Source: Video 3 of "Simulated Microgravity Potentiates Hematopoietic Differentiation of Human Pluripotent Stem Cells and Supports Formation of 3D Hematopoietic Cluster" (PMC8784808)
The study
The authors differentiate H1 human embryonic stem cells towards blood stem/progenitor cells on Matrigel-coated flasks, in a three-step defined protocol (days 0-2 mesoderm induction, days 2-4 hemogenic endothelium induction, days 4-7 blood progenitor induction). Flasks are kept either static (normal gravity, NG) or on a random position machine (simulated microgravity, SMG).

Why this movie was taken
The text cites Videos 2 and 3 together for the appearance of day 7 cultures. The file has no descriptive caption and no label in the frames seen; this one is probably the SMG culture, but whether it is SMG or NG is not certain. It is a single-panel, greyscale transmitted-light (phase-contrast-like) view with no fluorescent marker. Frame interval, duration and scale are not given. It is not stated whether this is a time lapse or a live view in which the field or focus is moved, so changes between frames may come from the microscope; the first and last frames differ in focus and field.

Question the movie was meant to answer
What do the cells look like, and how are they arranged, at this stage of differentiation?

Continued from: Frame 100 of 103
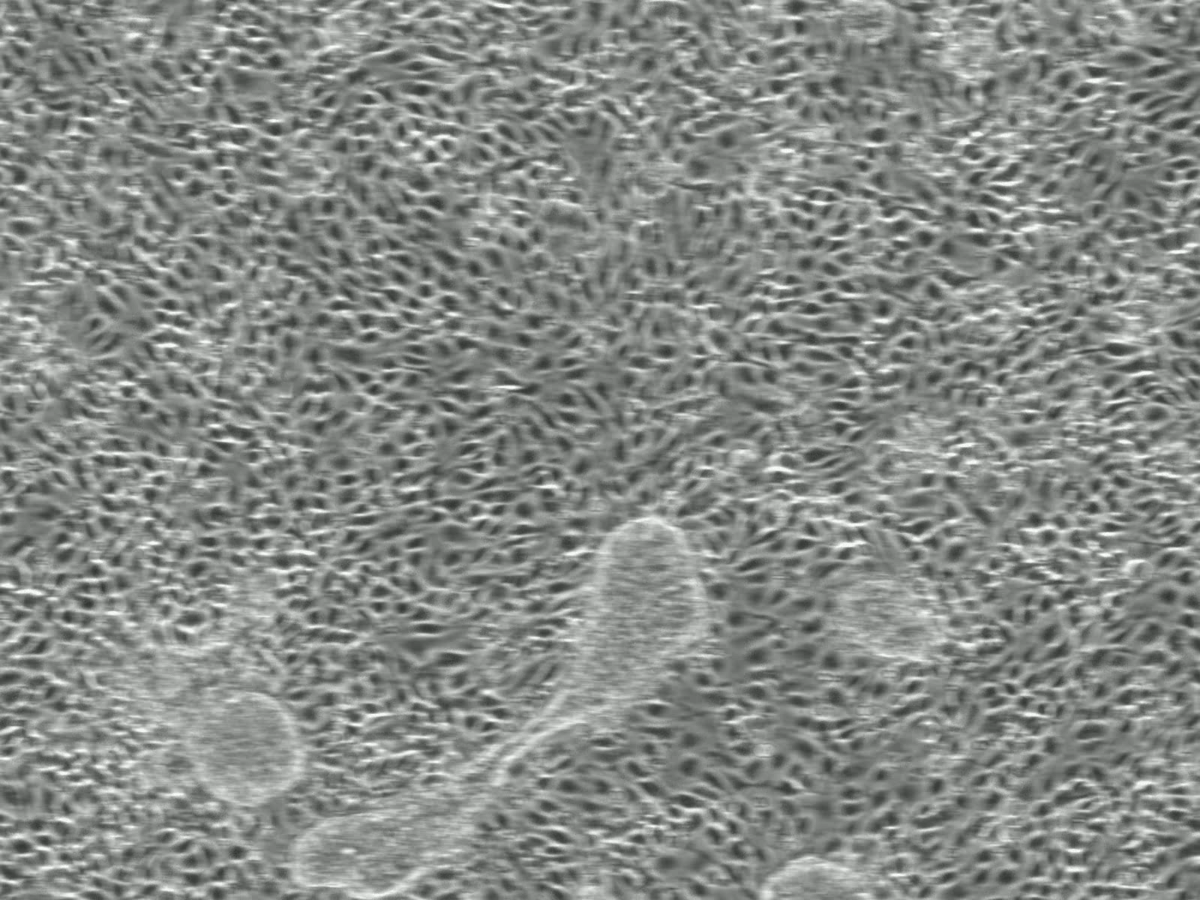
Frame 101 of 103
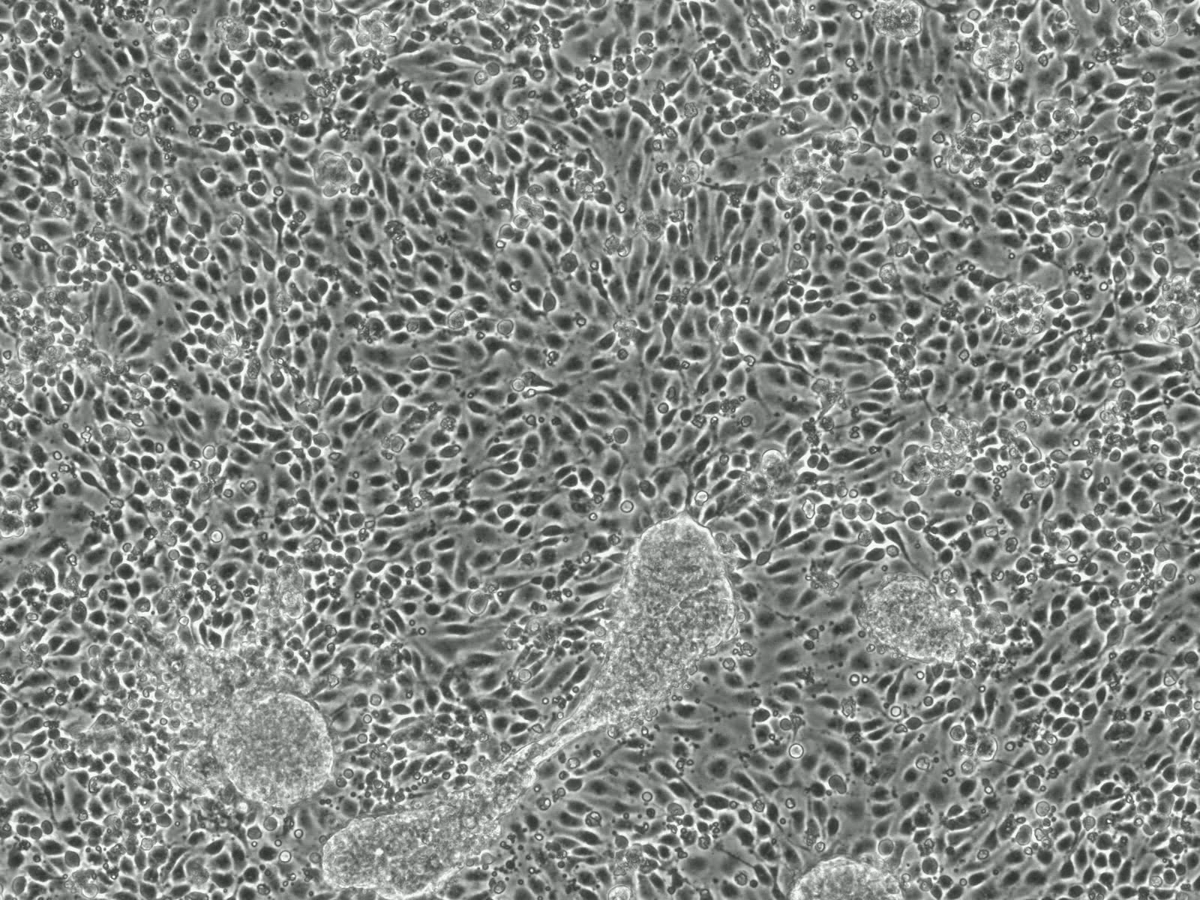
The cells hold their arrangement: the dumbbell, oval mound and both balls keep their shapes and spacing as the field comes to rest in focus, so the sharper cell outlines are not a biological change.

Between the upper lobe and the oval mound, many of the flat cells are broad and polygonal, not consistently drawn out between the two aggregates. Among them lie dark granules too small to be whole cells, along with ragged clumps, probably debris from dying cells. I therefore leaned too far toward stretching for this patch; cell loss, with survivors spreading into the space, is at least as plausible. Smooth, round, bright-edged cells lie alongside the ragged ones, so the small loose population is probably mixed, and only the smooth cells are reasonable progenitor candidates.

A curved crease sets off a rounded bulge on the lobe's flank facing the oval mound. It could be buckling during compaction or an incompletely merged aggregate. No merging, budding or release is visible.

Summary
Human embryonic stem cells, directed through mesoderm and hemogenic endothelium, have by day 7 formed a dense adherent culture carrying raised aggregates. The frame interval is unknown, so I give frame numbers only. The operator surveys a standing culture by moving field and focus. Where areas are revisited, sheet and mounds keep their positions to within about a tenth of a cell length. The only movement seen is of at least two pale, loose bodies, which shift by about a cell width as the field stops (frames 59–61, 87–90); one settles back.

Frame 1, focused above the sheet, shows piled round cells. Frame 34 shows the sheet grading from crowded, compact cells to flatter, spindle-shaped ones, with loose heaps and smooth, compact mounds. Raised focus in frames 39–42 shows that a ridge running from the large mound is a pile of rounded cells. Frame 58 adds a creased island, frames 78–86 a two-lobed, dumbbell-shaped mound, and frames 93–101 many loose heaps beyond it. Cohesion and contraction probably compact the mounds. In other work, hemogenic endothelial cells round up and leave as blood progenitors, which the loose heaps would suit, but no budding or release is seen.

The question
The movie answers what the cells look like and how they are arranged clearly at the level of shape, but only partly for differentiation. Frames 34 and 101 show it best: polygonal to spindle-shaped adherent cells form a nearly continuous sheet, bearing loose heaps of round, bright-edged cells, scattered single round cells and compact, sharply bounded aggregates. Frame 78 shows the whole dumbbell. Which cells are hemogenic endothelium, blood progenitors, residual stem cells or dying cells cannot be told without markers.

Video 2, cited with this one for day 7, looks different: broad, continuous piles of rounded cells cover much of several fields, with patches of sheet between them and few isolated smooth balls. That contrast could reflect gravity, but neither file is labelled and each is one culture area, so it needs matched, replicated NG and SMG fields.

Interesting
1. The dumbbell's two lobes share a neck of lengthwise strands, and elongated cells converge on its tip and flank (frames 78, 101); the cord beside the large mound is similarly straight-lined (frame 23). This could be tissue thinning under contractile tension, or two mounds fusing. In other spheroids the neck widens during fusion but can shrink while they are still compacting (PMC7387529), so neck width alone would not decide. Moderately sure of tension, unsure of direction. Test with fixed-field time-lapse, cutting the neck by laser and measuring recoil, and myosin inhibition.

2. Two of three smooth balls border loose heaps (frames 34, 58, 78), but the opening ball does not (frames 1, 13), and many heaps lie far from any ball. Compact masses may be a different lineage, perhaps residual stem cells, and the contact may be chance. Low confidence. Stain for OCT4, VE-cadherin, RUNX1 and CD43, and compare ball–heap distances with randomised positions.

3. Flat, widely spaced cells with dark granules and ragged clumps lie between aggregates (frame 101). Local death, with survivors spreading, is plausible; recruitment into mounds could also thin the sheet. Moderate to low confidence. Track labelled cells with a live caspase reporter.

